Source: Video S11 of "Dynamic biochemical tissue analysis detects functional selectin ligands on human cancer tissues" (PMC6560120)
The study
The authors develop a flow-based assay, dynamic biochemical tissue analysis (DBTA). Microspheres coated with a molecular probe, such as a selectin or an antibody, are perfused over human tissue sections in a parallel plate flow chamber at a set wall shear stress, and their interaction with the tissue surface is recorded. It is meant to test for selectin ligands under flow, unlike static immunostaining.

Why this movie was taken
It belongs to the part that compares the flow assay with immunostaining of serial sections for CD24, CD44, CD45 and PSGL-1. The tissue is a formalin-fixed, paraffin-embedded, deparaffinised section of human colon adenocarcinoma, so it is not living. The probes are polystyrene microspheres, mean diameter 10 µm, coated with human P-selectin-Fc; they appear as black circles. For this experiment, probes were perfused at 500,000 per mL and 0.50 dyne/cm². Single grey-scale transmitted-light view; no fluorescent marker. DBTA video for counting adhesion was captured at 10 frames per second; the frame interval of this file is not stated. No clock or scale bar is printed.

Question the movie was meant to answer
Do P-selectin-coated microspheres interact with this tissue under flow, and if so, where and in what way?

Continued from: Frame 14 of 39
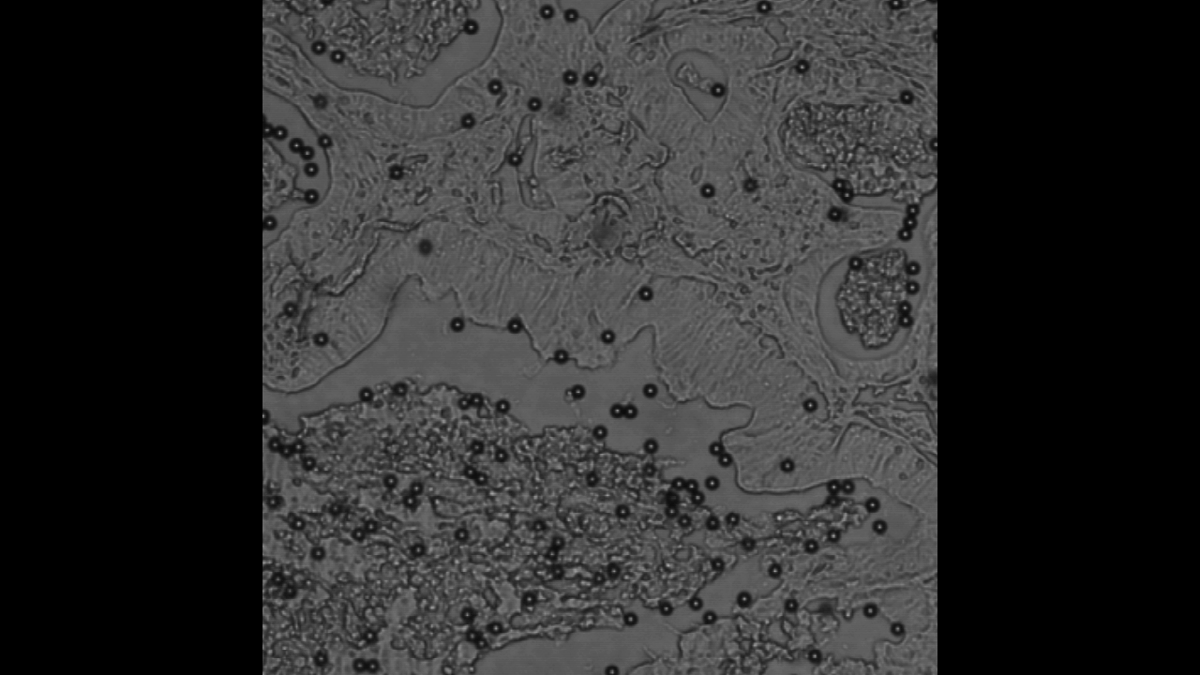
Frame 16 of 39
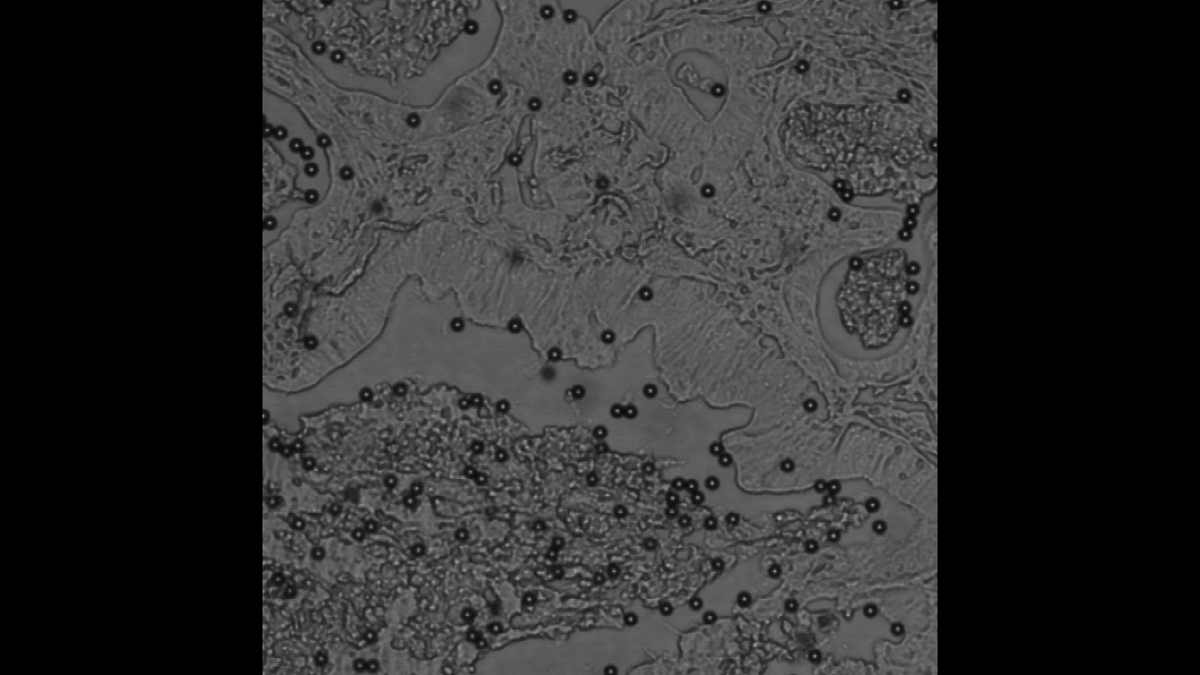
The tumour epithelium again lets a P-selectin probe go after contact at the right-hand apical edge. The arriving bead overlaps the held one, then lies about 0.8 of a diameter downstream while a bead still occupies the original site. Overtaking is most likely, although an exchange of beads cannot be excluded. The bead just below shifts about a quarter of a diameter, perhaps from the encounter.

By contrast, the probe newly captured at the left-hand gland border keeps its place, so that arrest is more than a momentary pause.

The probe at the apical tip continues by roughly 0.4, then 0.2 of a diameter. A second probe on the left-hand epithelium creeps about 0.35 to 0.5 per frame, far slower than free beads nearby. Similar slow travel at separate epithelial sites favours rolling on short-lived bonds over one local snag, though friction is not ruled out.

Two stromal probes advance evenly at about two diameters per frame, and another crosses debris at nearly four, so none is visibly tethered. The bead that escaped the rounded gland edge has now reached the debris border beside a held bead, where its capture is open.

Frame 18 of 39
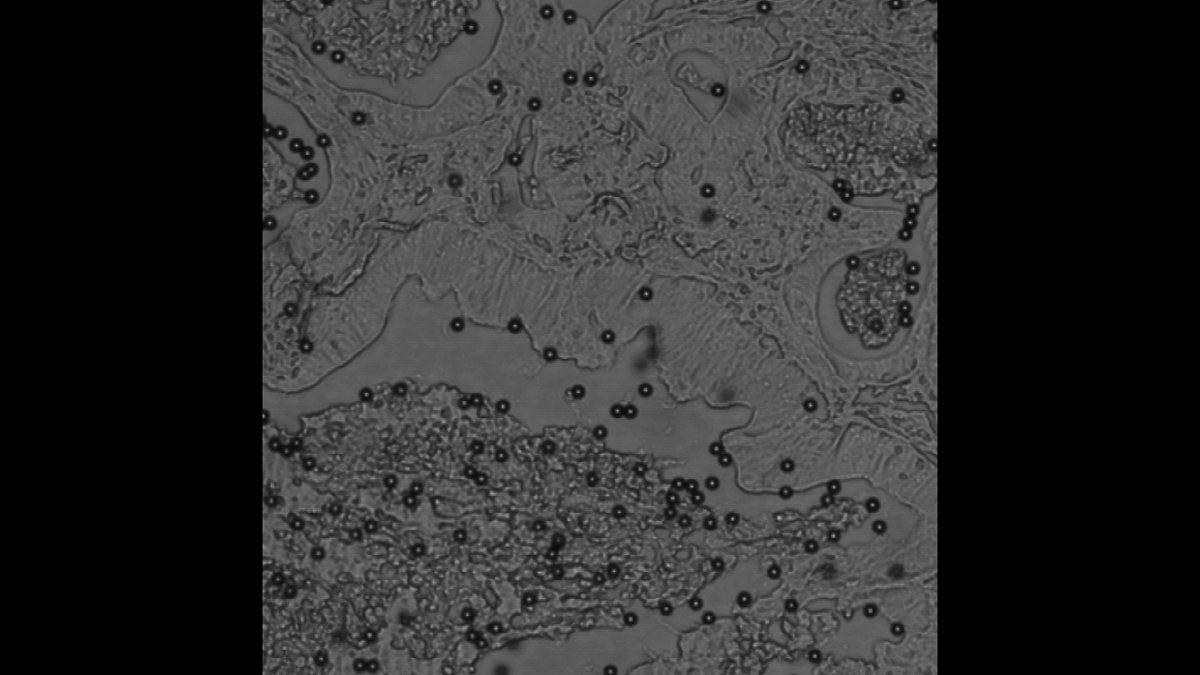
The tumour epithelium again releases its contacts. The probe freed at the right-hand apical edge moves away along the cell border in two steps of about one diameter while a bead remains at the original site. The probe that reached the debris border has passed its held neighbour and crosses debris at about 1.6 diameters per frame, so that encounter also ends in escape.

The apical-tip probe barely moves, then advances about 0.2 of a diameter, and the left-hand epithelial probe creeps about 0.2 per frame. This stop-and-go motion fits a few P-selectin bonds breaking and re-forming. However, a bead over apparently bare lumen beside the epithelium shifts similarly, by about a quarter of a diameter in total. Slow creep is therefore not specific to visible tissue; unseen mucin or non-specific surface adhesion could cause it, which weakens the earlier rolling argument.

A stromal probe, after steps of about 1.4 and 1.1 diameters, now overlaps a held bead in the left-hand gland; capture there is open.

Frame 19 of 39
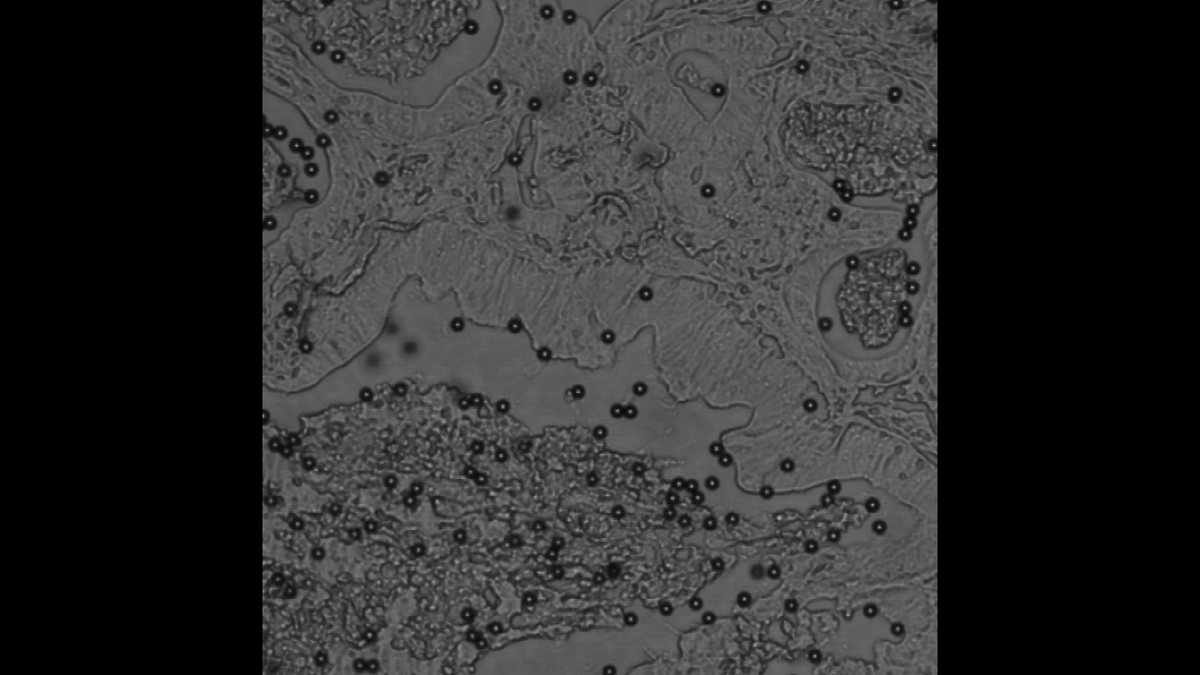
The fixed tissue releases another probe: the bead overlapping a held one in the left-hand gland has moved about 1.5 diameters downstream while its neighbour stays, so that contact ends in escape. The bead captured earlier at the same gland's border remains fixed close by, so capture is selective even over a short distance. Over the main debris, another bead clears a held probe by about 2.5 diameters, again without a visible tether.

The apical-tip probe speeds up again to about 0.4 of a diameter along the tumour-cell border, as a few P-selectin bonds breaking might allow. Yet the bead over bare lumen advances by the same amount, its slow travel now continuing for another frame. This further weakens slow speed alone as a sign of ligand-specific rolling; non-specific adhesion or unseen mucin could retard both.

The bead freed at the right-hand apical edge keeps about one diameter per frame, at the slow end of free motion. In the right-hand gland, a probe crosses from debris onto the luminal gap by nearly four diameters, probably untethered and above the surface. Most other retained beads remain fixed.

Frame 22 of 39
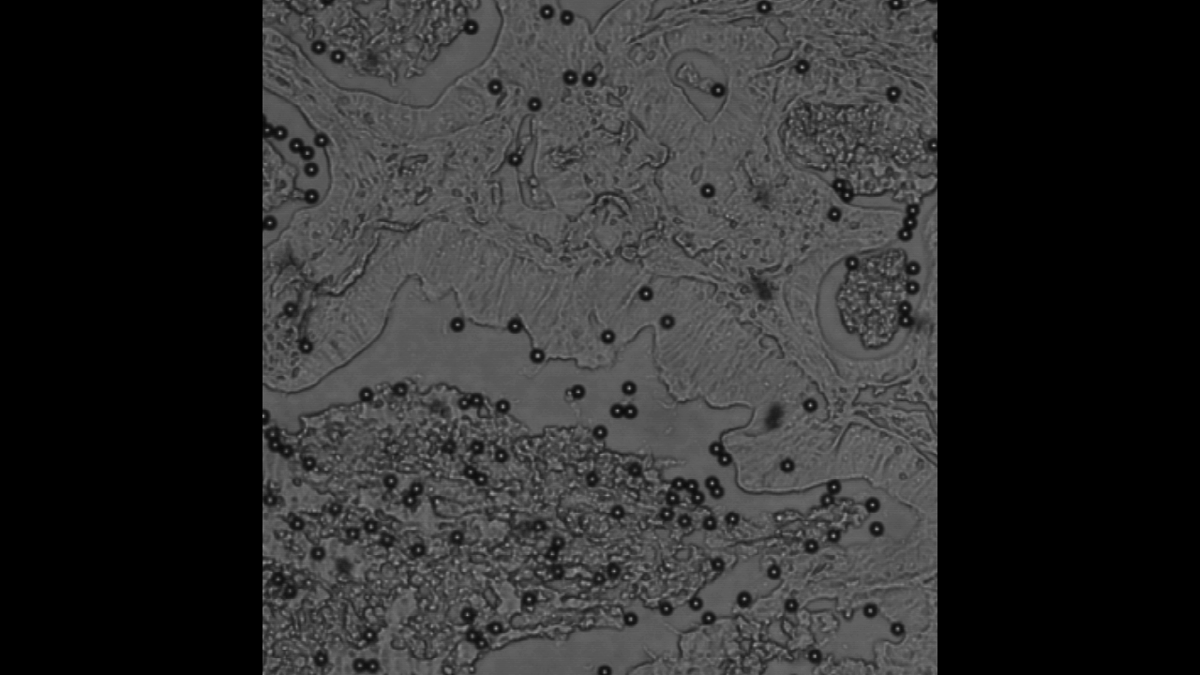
The fixed tissue holds some P-selectin beads to a slow creep while flow stays steady. One free probe covers nearly four diameters in each frame, from the right-hand gland's luminal gap across stroma onto columnar epithelium, without pausing. Over debris, another moves about 1.9 per frame past held beads.

Against that constant drag, the apical-tip probe almost stops, then advances about 0.25 of a diameter in each of two frames. The bead over apparently bare lumen goes from about 0.1 to 0.35, so the changes in pace arise from local contacts. Short-lived P-selectin bonds could explain this at the tumour-cell border. The lumen bead, however, is now the faster of the two with no visible tissue beneath, so unseen mucin or non-specific adhesion remains equally plausible there.

At the downstream end of the main debris, a probe long lodged against two held beads edges around them by about 0.2 to 0.9 of a diameter per frame while they stay put. Neighbouring beads had evidently helped to block it, so some debris retention is mechanical.

The probe freed at the right-hand apical edge crosses onto the lumen at about one diameter per frame and reaches a held bead beside the debris edge. Capture or mere collision is still open.

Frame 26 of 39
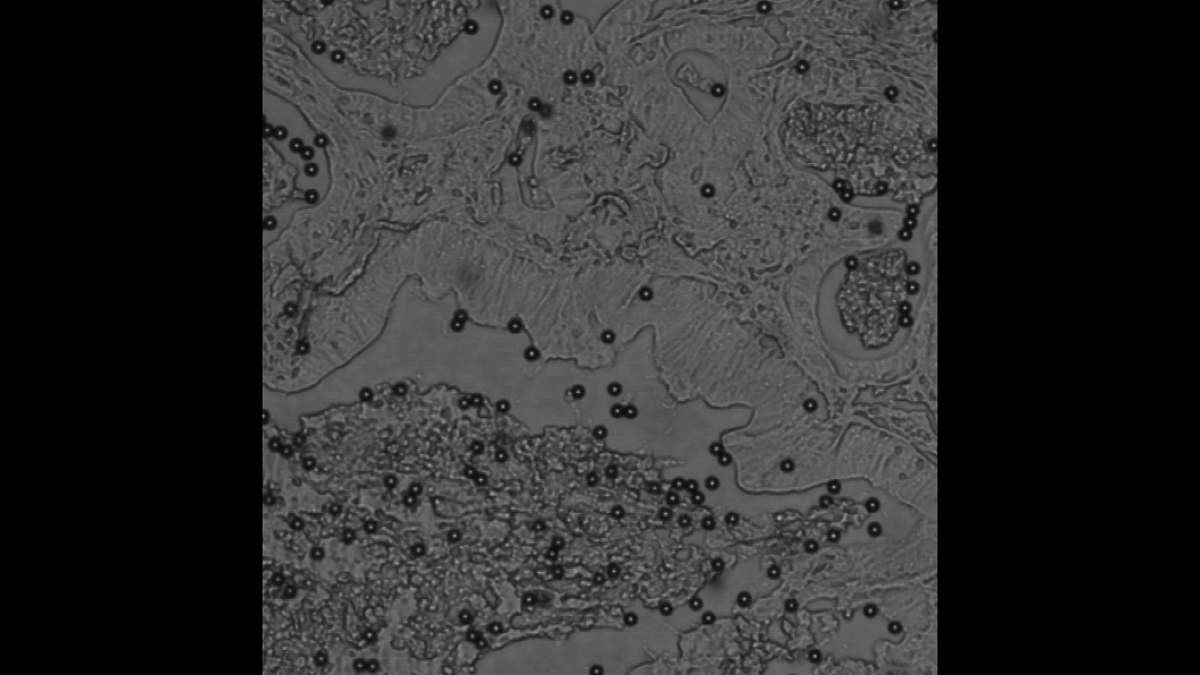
The fixed tissue keeps releasing fast P-selectin probes while a few held beads creep at changing speeds. The free probe crosses the columnar epithelium in four even steps of nearly four diameters, skims a held bead at the apical edge without slowing, and now lies beside another. Such steadiness suggests it formed no lasting ligand bonds. The probe beside the debris edge also escapes, continuing over debris at about one diameter per frame, so that encounter was a brief contact at most.

A new, slower probe has entered the upper right gland along the lower side of its contents and eases from about 1.5 to 1.2 diameters per frame; whether it is being caught is open.

The apical-tip probe covers only about half a diameter in total, then stalls, and the left-hand epithelial probe has almost stopped. Stronger local bonding or friction could hold both. A slow bead on debris instead speeds up from about 0.2 to over 0.5 of a diameter per frame, as losing bonds might allow. The bead over bare lumen travels about a full diameter, again unevenly, so creep still cannot by itself demonstrate ligand recognition.

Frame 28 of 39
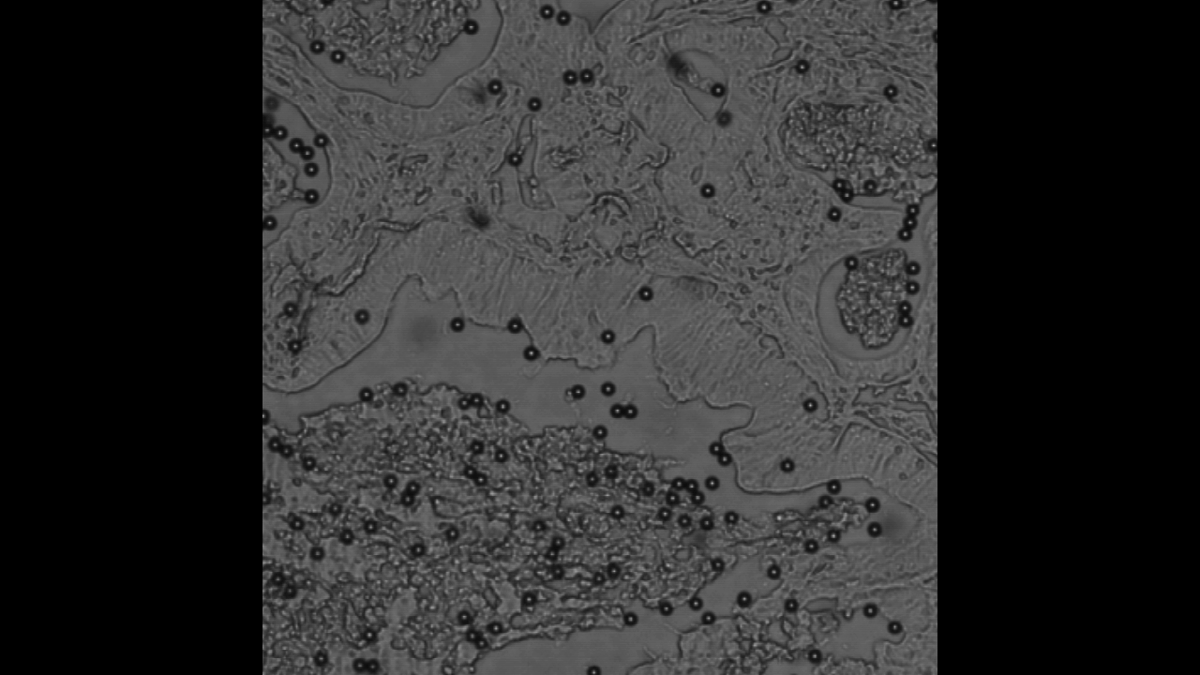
The fixed tissue now slows a second free P-selectin probe almost to rest. The bead that entered the upper right gland drops from about 1.2 to 0.7, then 0.2 of a diameter per frame along the lower border of the luminal contents. It stops nearly two diameters short of the held beads ahead, so they do not block it. Bonds forming in succession could brake it this way, as could rough debris.

The tumour epithelium meanwhile releases a faster probe: the bead beside the held one at the apical edge crosses the bare lumen and then the left-hand epithelium at nearly four diameters per frame, while its neighbour stays. Its pace is the same over gap and tissue, so fluid drag sets it. A bead this fast probably rides above the ligands.

Slow beads still change pace individually. The left-hand epithelial probe, almost stopped before, advances about 0.4 then 0.1 of a diameter, and the bead that was accelerating on the main debris stops abruptly. The apical-tip probe stays essentially stalled, whereas the bead over bare lumen creeps about 0.2 to 0.3 per frame, so non-specific adhesion or unseen mucin remains possible. Most other retained beads hold.

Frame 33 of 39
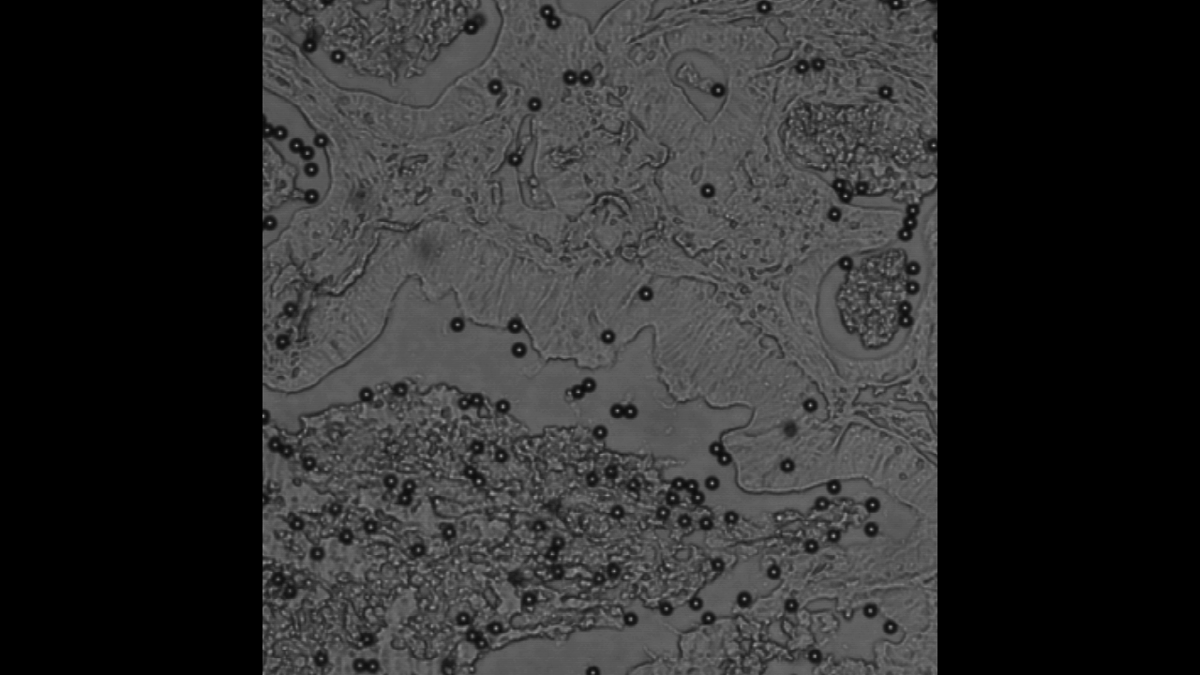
The fixed tumour epithelium is loosening its hold on the apical-tip probe. After three frames of barely moving, the probe advances about 0.2, then 0.5 of a diameter, edging off the cell border toward bare lumen, so its earlier stall was a pause. Losing P-selectin bonds as it leaves the epithelial edge would explain this, as would clearing a rough spot. It remains slower than free beads.

The slow bead over bare lumen moves about half a diameter in each of two frames, then drops to 0.2 as it meets a held bead. This slowing is probably mechanical, showing that neighbours can add retention unrelated to tissue ligands.

The probe caught on the upper right gland's contents creeps a little further, then settles, so its arrest is holding. The left-hand epithelial probe continues unevenly, by about one diameter overall, while a fast bead passes its site without capture. In the upper right stroma, a probe arrives at a held bead after steps of roughly 1.9, 1.9 and 1.7 diameters; capture is open. Most debris-associated beads stay fixed.

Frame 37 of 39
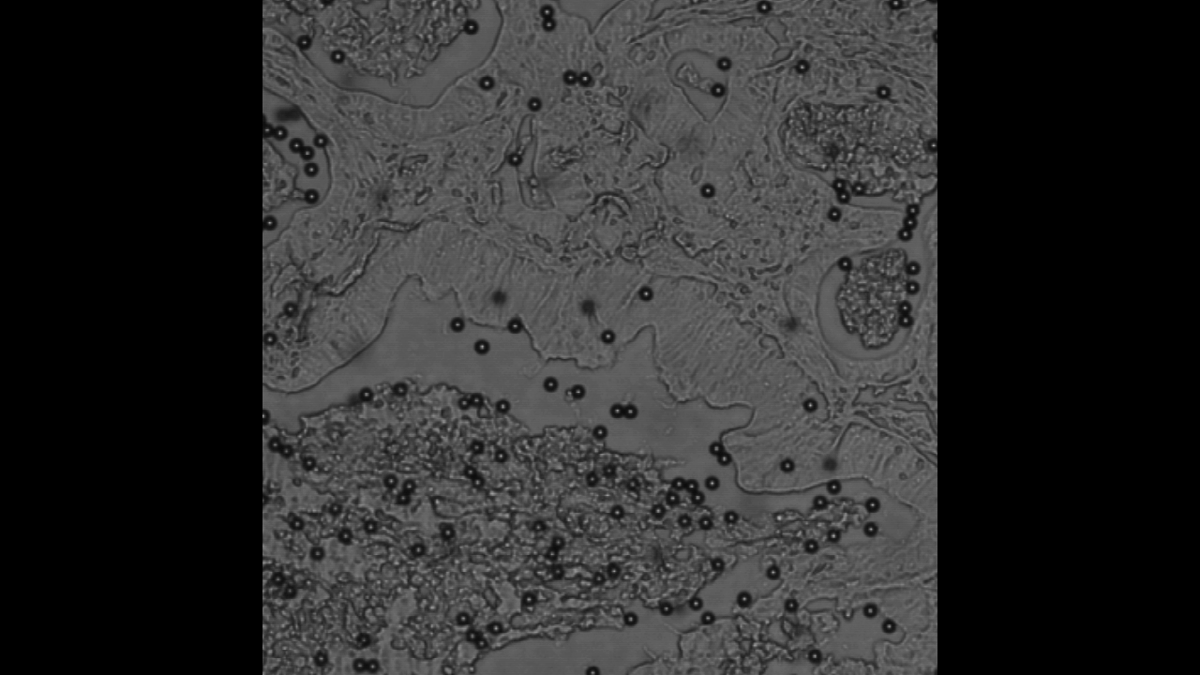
The apical-tip probe has now left the tumour-cell border, and its pace rises to about 0.6 to 0.75 of a diameter per frame over bare lumen. Release from P-selectin bonds at the epithelial edge would explain this, as would loss of friction or lodging there. It is still slower than clearly free beads, so some retardation persists where no tissue is visible.

The other bare-lumen bead is not arrested: it skirts the held bead's flank, then speeds up from about 0.4 to nearly one diameter per frame while that neighbour stays fixed. The detour supports mechanical obstruction, and its final pace approaches that of the slowest free beads. In the upper right stroma, the open encounter ends in escape; the probe slows to about 0.9 of a diameter at contact, then recovers to 1.6 and over two, so any hold was brief.

The left-hand epithelial probe creeps about one diameter in total, and a stromal one about 0.7, so slow motion is not confined to epithelium. Most debris-associated beads remain held.

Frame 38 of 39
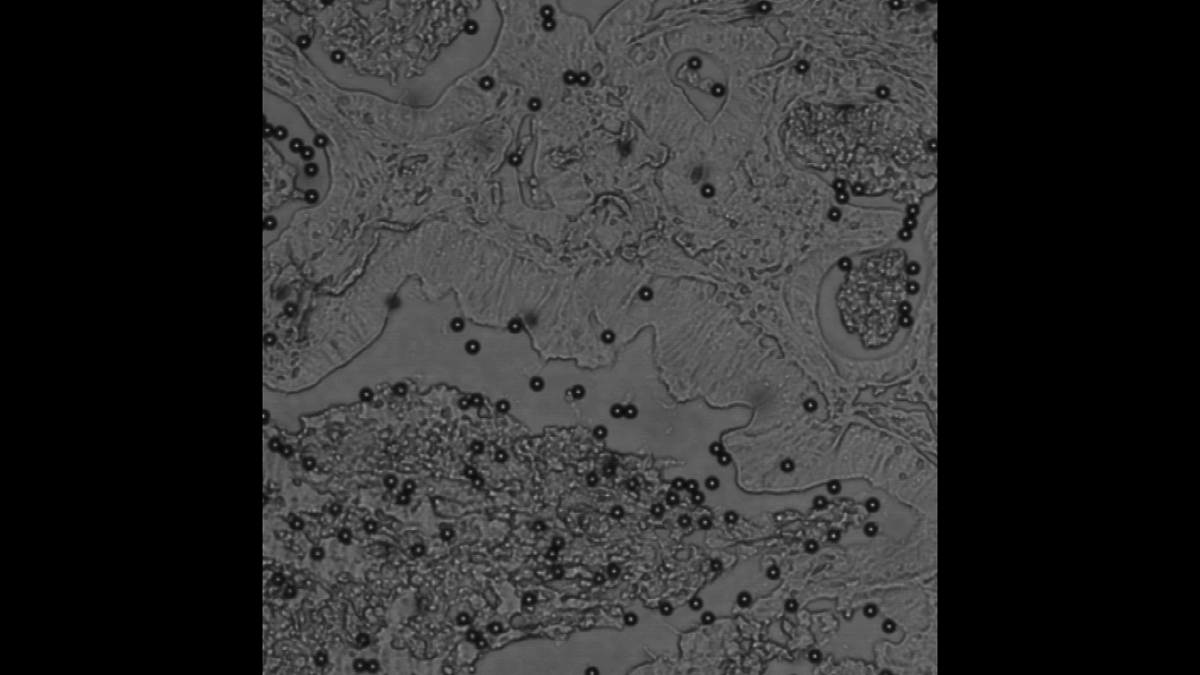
The fixed tissue keeps most P-selectin beads in place while the few mobile ones near the surface move at their own pace. The probe that left the apical tip advances another 0.7 of a diameter over bare lumen, and the other bare-lumen bead, now clear of its obstructing neighbour, about one. The first remains slower than clearly free beads, so weak non-specific adhesion, friction or unseen mucin probably still slows it; the second now matches the slowest free beads and may be untethered, simply rolling close to the surface. Neither returns to its earlier near-stall, which fits release from local contacts, although this does not identify those contacts as selectin bonds.

In the upper right stroma, the escaped probe crosses a small enclosed space by about 2.2 diameters while the held bead there stays, so no lasting tether remains. A stromal bead creeps about 0.2 of a diameter toward a stationary neighbour, near enough for contact to obstruct it. Out-of-focus beads pass higher in the flow, too far from the tissue to test its ligands.

